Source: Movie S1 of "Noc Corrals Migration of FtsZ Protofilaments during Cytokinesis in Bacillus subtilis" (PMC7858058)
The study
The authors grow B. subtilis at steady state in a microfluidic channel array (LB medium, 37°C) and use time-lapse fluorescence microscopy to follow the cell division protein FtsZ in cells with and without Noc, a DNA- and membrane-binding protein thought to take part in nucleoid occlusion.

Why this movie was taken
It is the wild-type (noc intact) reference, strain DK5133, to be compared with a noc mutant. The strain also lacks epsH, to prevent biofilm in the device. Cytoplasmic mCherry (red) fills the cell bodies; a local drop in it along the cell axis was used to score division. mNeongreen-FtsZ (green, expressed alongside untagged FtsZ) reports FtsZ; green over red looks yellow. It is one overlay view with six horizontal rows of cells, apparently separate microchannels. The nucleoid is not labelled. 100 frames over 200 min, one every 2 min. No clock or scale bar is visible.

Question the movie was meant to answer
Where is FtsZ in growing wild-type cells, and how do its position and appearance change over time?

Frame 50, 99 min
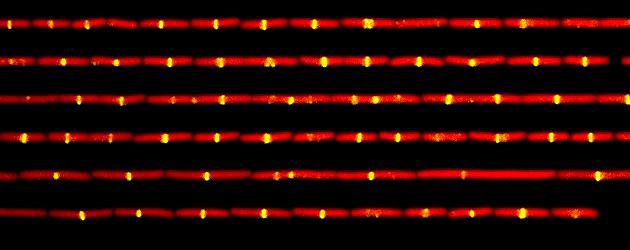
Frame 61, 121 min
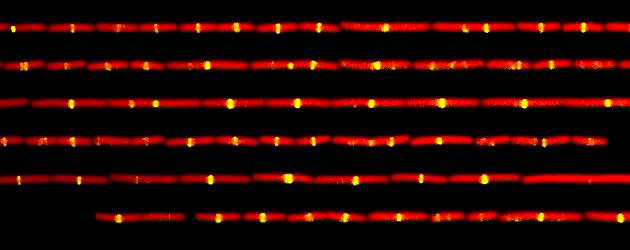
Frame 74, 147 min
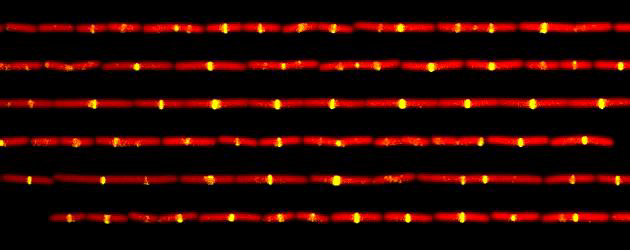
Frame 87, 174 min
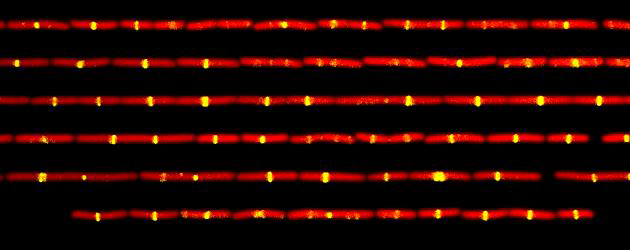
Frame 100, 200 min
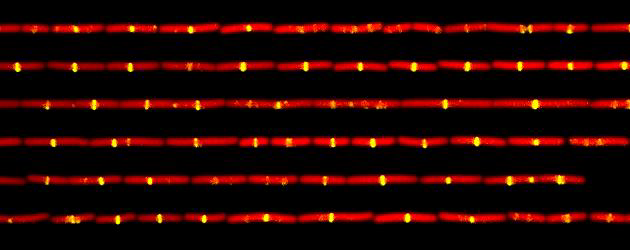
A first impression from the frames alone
One midcell FtsZ cloud resolves into two lasting rings in one cell, which then divides at both sites into three cells. Seen: the cloud does not condense into one ring. Two clusters stand apart by 147 min and become two bands that persist side by side through 176 min while the cell nearly doubles in length with level mCherry between them. One closes by about 184 min and the other by about 190 min, with mCherry dips at both. Inference: two rings can share one FtsZ pool without one eliminating the other, and delay in condensation may have let both sites capture filaments. Possibly two inter-nucleoid gaps were open, so the middle cell may inherit a nucleoid. Its length, roughly that of a short newborn, is compatible with this, but the nucleoid is unlabelled. Each ring taking about 35 min or more to close suggests a delay from sharing.

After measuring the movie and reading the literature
One wild-type bacterium divides at two rings at once
One wild-type Bacillus cell built two division rings, at one third and two thirds of its length, and both closed within about four minutes to give three long daughters; why it did so is not known, but similar cells in a DNA-labelled movie carry DNA in the middle piece.

What is not known comes first. The DNA of this cell is unlabelled, there is no membrane label, and nothing here shows why it built two rings. The easiest cause, that it was late and therefore long, failed as a rule: none of 8 other cells in the movie that were long when a bright FtsZ band first appeared kept two bands, and a far longer cell in row 5, poor in FtsZ, held at most one weak lasting band.

What is seen is firm. A wild-type Bacillus cell normally builds one FtsZ ring at its middle and gives two daughters. The row 4 cell was born at about 123 min and grew 3.5-fold as one compartment. Its FtsZ stayed loose for about 25 min, nearly forming one ring at 139 min and losing it. From 149 min two bands stood at one third and two thirds of the length. mCherry between them stayed far above the level at true borders. The right band closed at about 184 min and the left about 4 min later, and all three daughters grew and formed bands. Among 220 cells tracked from birth it had the longest run of two bands astride midcell.

Two inferences of the first reader do not hold. Closure was not slow: 34 to 40 min is ordinary (Fig. 4C). The middle daughter was not short; it was the longest. Sharing may have slowed the filling of the left ring, about 22 min against 11, but that is one ring.

The guess about DNA gains indirect support. In the nucleoid-labelled wild type (S3), HBsu was higher between the rings than at them in 4 of 4 two-ring cells measured, clearly in row 2, shallowly in others. The row 2 cell closed its rings 8 to 10 min apart. Over both wild-type movies, 9 two-ring cells were inspected and 2 closed nearly together; most of the rest closed in sequence. They were picked for having two rings, so this is no rate, and the noc mutant could not be compared.

The best account is two usable sites, probably two nucleoid gaps, with enough FtsZ for both. For this cell it is inferred.

I found nothing on this in the source paper's text or its seven figures. The same lab described offset multiple divisions in long minD cells (PMC7078482), and another group set aside cells 'having multiple divisions' (PMC6813450). What remains new is the ring-by-ring history in wild type. Scoring two-ring cells among the authors' 13,000 tracked cells would give the frequency.

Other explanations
(1) Loose-cloud instability let both sites capture filaments (first reader): about 25%. For: a near-ring at frame 70 was lost before two bands appeared. Against: in the S3 row 2 cell two bands coexist without a long cloud. One cell cannot separate this from two open gaps.
(2) Two sister cells with an unseen septum: about 3%. No mCherry dip for over 30 min; continuous lineage. No membrane label, so it cannot be excluded outright.
(3) FtsZ shed from a closing ring, as the paper describes for noc: about 7%. No mature ring preceded the pair here; it may fit some of the sequential cells.
(4) Sharing slows closure: about 5%; both closure times are normal. Sharing slows MATURATION: possible (about 40%), since the left ring took about 22 min against about 11 +/- 3, but this is one ring in one cell and saturated pixels limit it.

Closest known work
PMC7078482 (opened by passages), the nearest: same lab, strain DK5133 and device. minD mutants occasionally have over-long division times, giving very long cells that divide at several sites simultaneously or slightly offset (Fig. 6), with rings competing for new FtsZ and maturation slowed 2-3-fold; wild type is described as dividing regularly once per cycle. Same: late, long, offset double division at constant FtsZ density. Left as new: it occurs with Min and Noc intact, both ring histories are followed from founding to closure, and equivalent wild-type cells have nucleoid between the rings.
PMC6813450 (opened by passages): B. subtilis single-cell study that excluded cells 'having multiple divisions', so such cells were known in practice; no ring data in the passages read.
PMC8079713 (opened by passages): loose nascent FtsZ condenses into one dense ring; the passages read do not mention two.
PMC7858058: source paper.
PMC9233674 and PMC3310732: search results only.

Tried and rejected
Sister cells: rejected from mCherry and lineage. Slow closure from sharing: rejected against Fig. 4C. Lateness or length as sufficient cause: rejected, 0 of 8 other long-at-first-ring cells plus the row 5 long cell. By the same automated measure the target itself first reaches a bright band at frame 70 (12 min, 57 px; 95th percentiles 10.1 min and 59 px), because of the brief near-ring, so its lateness is strong only for the lasting rings. FtsZ signal was low (6.9-10.8 per px) at frames 64-67, perhaps because faint loose signal falls below the display cut-off. Tracker limits: 185 of 533 S1 tracks end in a scored division; raw two-peak lists are mostly future daughters' quarter rings; an earlier stricter filter did recover the target as its longest hit.

